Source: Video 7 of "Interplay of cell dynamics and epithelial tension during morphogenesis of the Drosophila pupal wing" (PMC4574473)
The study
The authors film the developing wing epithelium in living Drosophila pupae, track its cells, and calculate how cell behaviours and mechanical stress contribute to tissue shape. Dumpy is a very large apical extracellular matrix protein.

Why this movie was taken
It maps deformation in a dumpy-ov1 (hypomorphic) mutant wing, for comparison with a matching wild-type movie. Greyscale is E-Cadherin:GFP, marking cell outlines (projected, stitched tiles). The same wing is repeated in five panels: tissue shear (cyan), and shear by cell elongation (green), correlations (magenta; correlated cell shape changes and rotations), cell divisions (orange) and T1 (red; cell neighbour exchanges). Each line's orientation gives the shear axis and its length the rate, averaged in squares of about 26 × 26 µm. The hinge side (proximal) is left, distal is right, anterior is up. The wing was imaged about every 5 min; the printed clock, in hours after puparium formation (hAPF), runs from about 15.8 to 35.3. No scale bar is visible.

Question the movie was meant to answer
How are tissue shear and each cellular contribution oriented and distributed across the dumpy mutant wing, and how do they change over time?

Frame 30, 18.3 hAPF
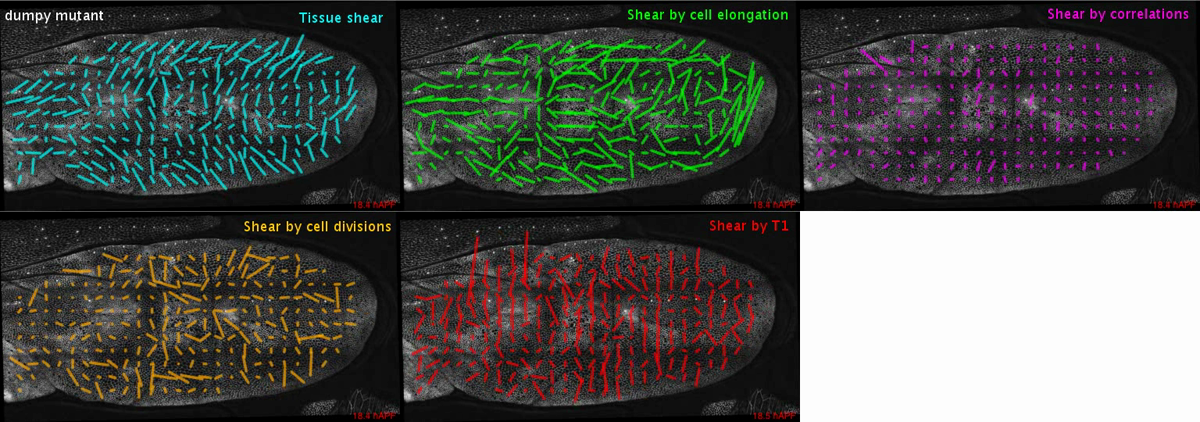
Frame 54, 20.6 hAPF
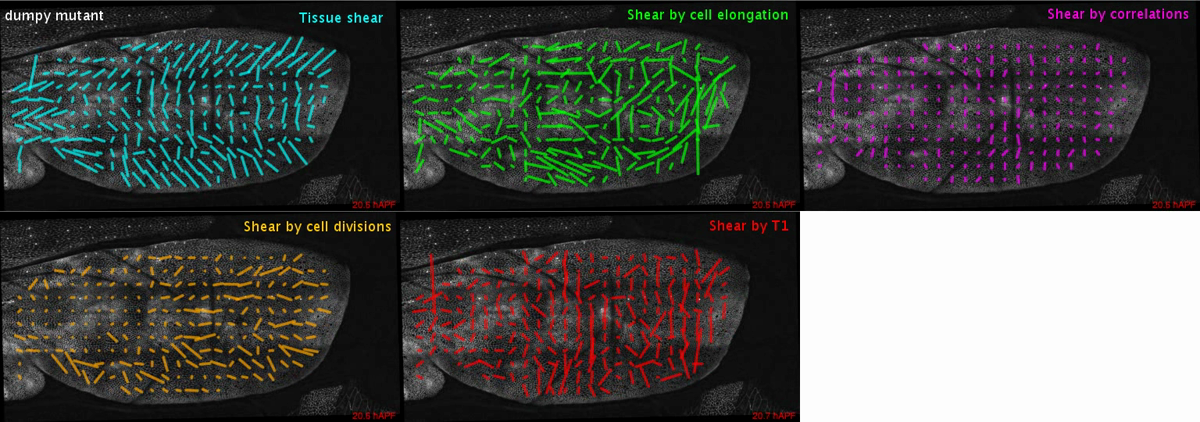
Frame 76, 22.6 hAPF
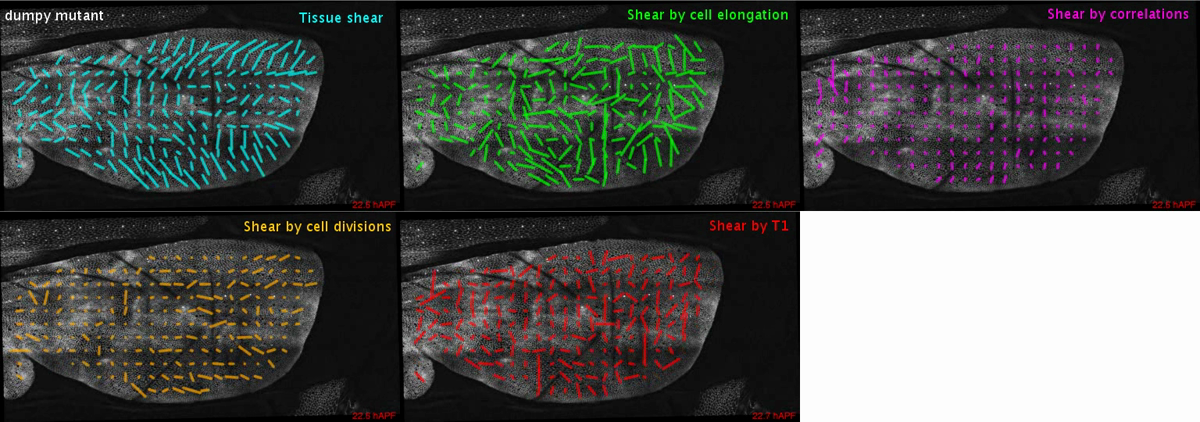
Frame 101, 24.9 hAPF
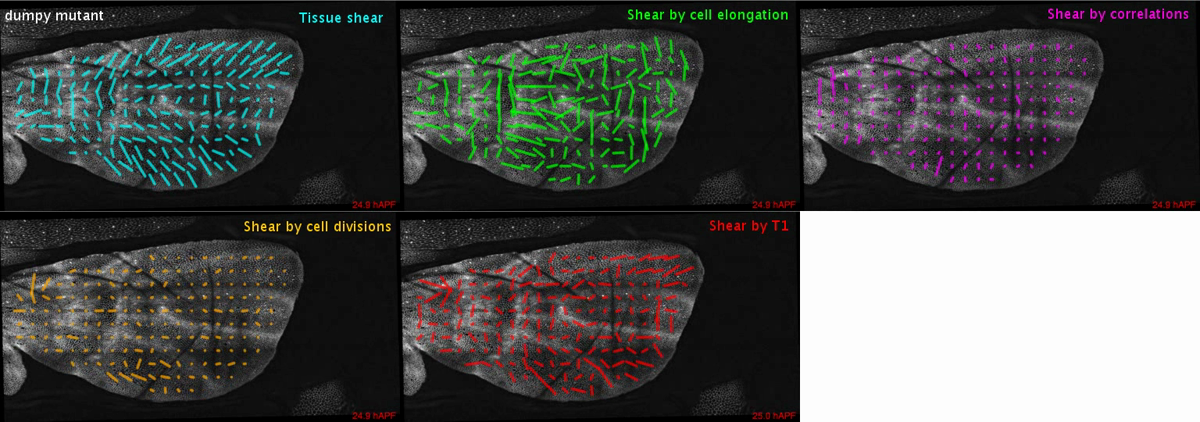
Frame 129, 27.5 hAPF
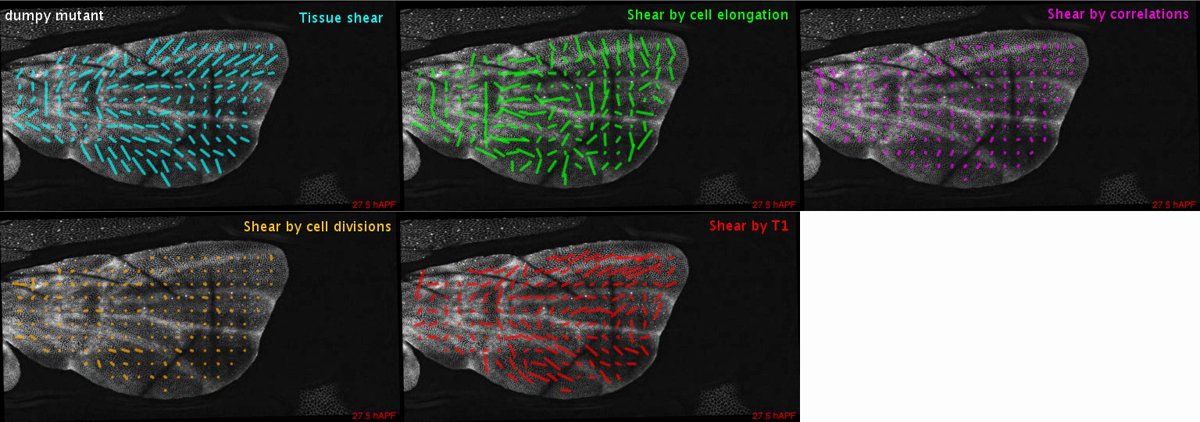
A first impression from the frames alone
The mirror-image fan of tissue shear may be drag from the side margins on a sliding blade. Seen: tissue shear tilts toward the anterior margin on the anterior side and toward the posterior margin on the posterior side, each pointing distally. This pattern lasts for hours while the blade slides hingeward. Established kinematics: if the centre moves toward the hinge faster than the flanks, the velocity gradient is simple shear with stretch axes at about 45 degrees, tilted as seen. Inference: the fan may report residual attachment or friction along both side margins rather than active local extension. The distal anchor would have failed while the lateral ones still resist. The notes describe the fan but do not explain it.

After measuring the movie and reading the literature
Lagging wing edges create the fan-shaped shear
In the one dumpy mutant fly wing filmed, the middle slides toward the body up to about twice as fast as the edges, so the fan-shaped pattern on the two sides is mostly sideways sliding plus opposite rotation; a normal wing does this too, and what holds the edges back was not tested in the mutant.

While the hinge contracts, the dumpy blade is drawn toward it and the printed shear lines open like a fan. The lines confirm this for hours: +39 to +45 degrees anteriorly and -46 to -54 posteriorly over frames 20-170, with little central tilt.

What is missing comes first: nobody freed a side margin in this mutant in a movie available here, only one dumpy wing is shown, and the closest test gave a mixed result. The cause is therefore inferred.

The kinematics are seen. I measured flow on the overlay-free copy of the wing in Video 2. In 4 of 4 time windows the centre moves hingeward fastest and the flanks rotate oppositely. At 20.1-22.6 hAPF the centre moves at about 22.7 um/h, the anterior edge at 14.6 and the posterior edge at 12.1, with rotations of -48 and +54 e-3/h. The tilt comes almost wholly from PD velocity changing across AP, so active oblique stretching is not needed. It is not pure simple shear: the blade also shortens along PD.

Failure of the distal anchor does not create the fan. The WT wing has equal or larger oblique shear early (60 and -38, against 49 and -38 e-3/h in dumpy). In dumpy the axes are steeper at 20.1-25.1 and the shear lasts longer (+38/-35 against +6/-4 at 25.1-27.6). But the one WT distal cut steepened only the anterior axis, and its shear faded with WT, so distal release alone does not explain the persistence.

Side resistance is plausible. The authors find tension-bearing anterior and posterior, but not distal, attachments in dumpy, and splayed stress; their fitted model, however, also weakens lateral links. After the WT anterior cut, the anterior oblique shear was absent for about the first hour (-7, against -46 posteriorly), then returned to +33 against -32, even beside the cut. Elastic recoil could explain the collapse, and the recovery shows that the severed attachment is not continuously needed. Remaining proximal anchors, a stiff margin or a central pull stay open. Pinning and friction cannot be separated; the margin moves at roughly half the central speed.

The source describes the WT fan and plots the dumpy one; Figures 8 and 10 were not viewed. Tan and Strutt already report PD velocity gradients near the WT margin, suggest margin stiffness, and find lower gradients in dpy-RNAi. What is left as new is the paired simple-shear reading of the fan in one dumpy wing, and the contrast with dpy-RNAi as a lead. Verdict: pattern confirmed, kinematics right, mechanism only partly supported.

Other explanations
1. Central hinge pull on a blade with a passive or stiffer margin, no margin-specific external drag (about 35%). For: fan recovery after the anterior cut; Tan and Strutt suggest a stiffer margin. Against: the profile persists far distally in dumpy, where a centrally pulled free sheet should move nearly rigidly (inference, not modelled).
2. Central blade contraction, with flanks lagging because they contract less (about 10%). For: PD shortening along the centre in dumpy at 17.6-22.6. Against: WT has the fan while its centre lengthens along PD.
3. Active local oblique extension on each flank (about 5%). Against: it does not predict equal and opposite rotation with dUy/dx near 0.
4. Elastic pins or friction, within the leading explanation: not separable. Margin tissue moves at about half the central speed, so it is not fully pinned; the source model uses one friction coefficient, not margin-specific drag.
5. Artefact: drift cannot produce a gradient; static background did inflate a first analysis, and the sign and axis survive strict masks.
6. Dumpy stripe between L3 and L4 as the brake: not supported, because the centre is fastest.

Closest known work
Nearest opened: PMC11806038 (Tan and Strutt 2025, passages opened). Same: in WT, rows near the posterior margin move slower than rows near L5, velocity_x changes across AP, velocity_y gradients are low, and a stiffer margin is suggested. Differs: local regions, not a mirrored whole-blade profile; their dpy-RNAi distal blade has a lower gradient than WT, whereas this dumpy-ov1 wing has a higher one at 22.6-27.6 hAPF (genotype, region and stage differ). Left as new: linking the printed fan to paired simple shear of opposite sign on both flanks, in 1 dumpy wing.
PMC4574473 (source, opened): fan, splayed stress, residual lateral attachments.
PMC7617321, PMC10843330, PMC6035286: search listings only, not opened.
Aigouy et al. 2010: not found in the open library; not read.

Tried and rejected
A first gradient analysis (dp rows of; edge rows of) used a mask that included static background and inflated dumpy flank exy to 81-88; replaced by a check. The distal-cut value at 25.1-27.6 exists only; its distal-cut values in other windows agree with a check within 4 e-3/h. Masks in a check are still imperfect: some WT outlines include tissue below the wing and one anterior-cut outline misses a posterior-distal patch, so WT deciles are less certain. In a check, spots at y 27-43 looked like a nearly pinned margin but lie above the wing (inference) and were not used. Rejected: fan unique to dumpy; fully pinned margin. Scale of Videos 8 and 9 is approximate, clocks are not aligned to WT, and there are no pre-cut frames. Not run: force model, second dumpy wing (none available), side-cut in dumpy.

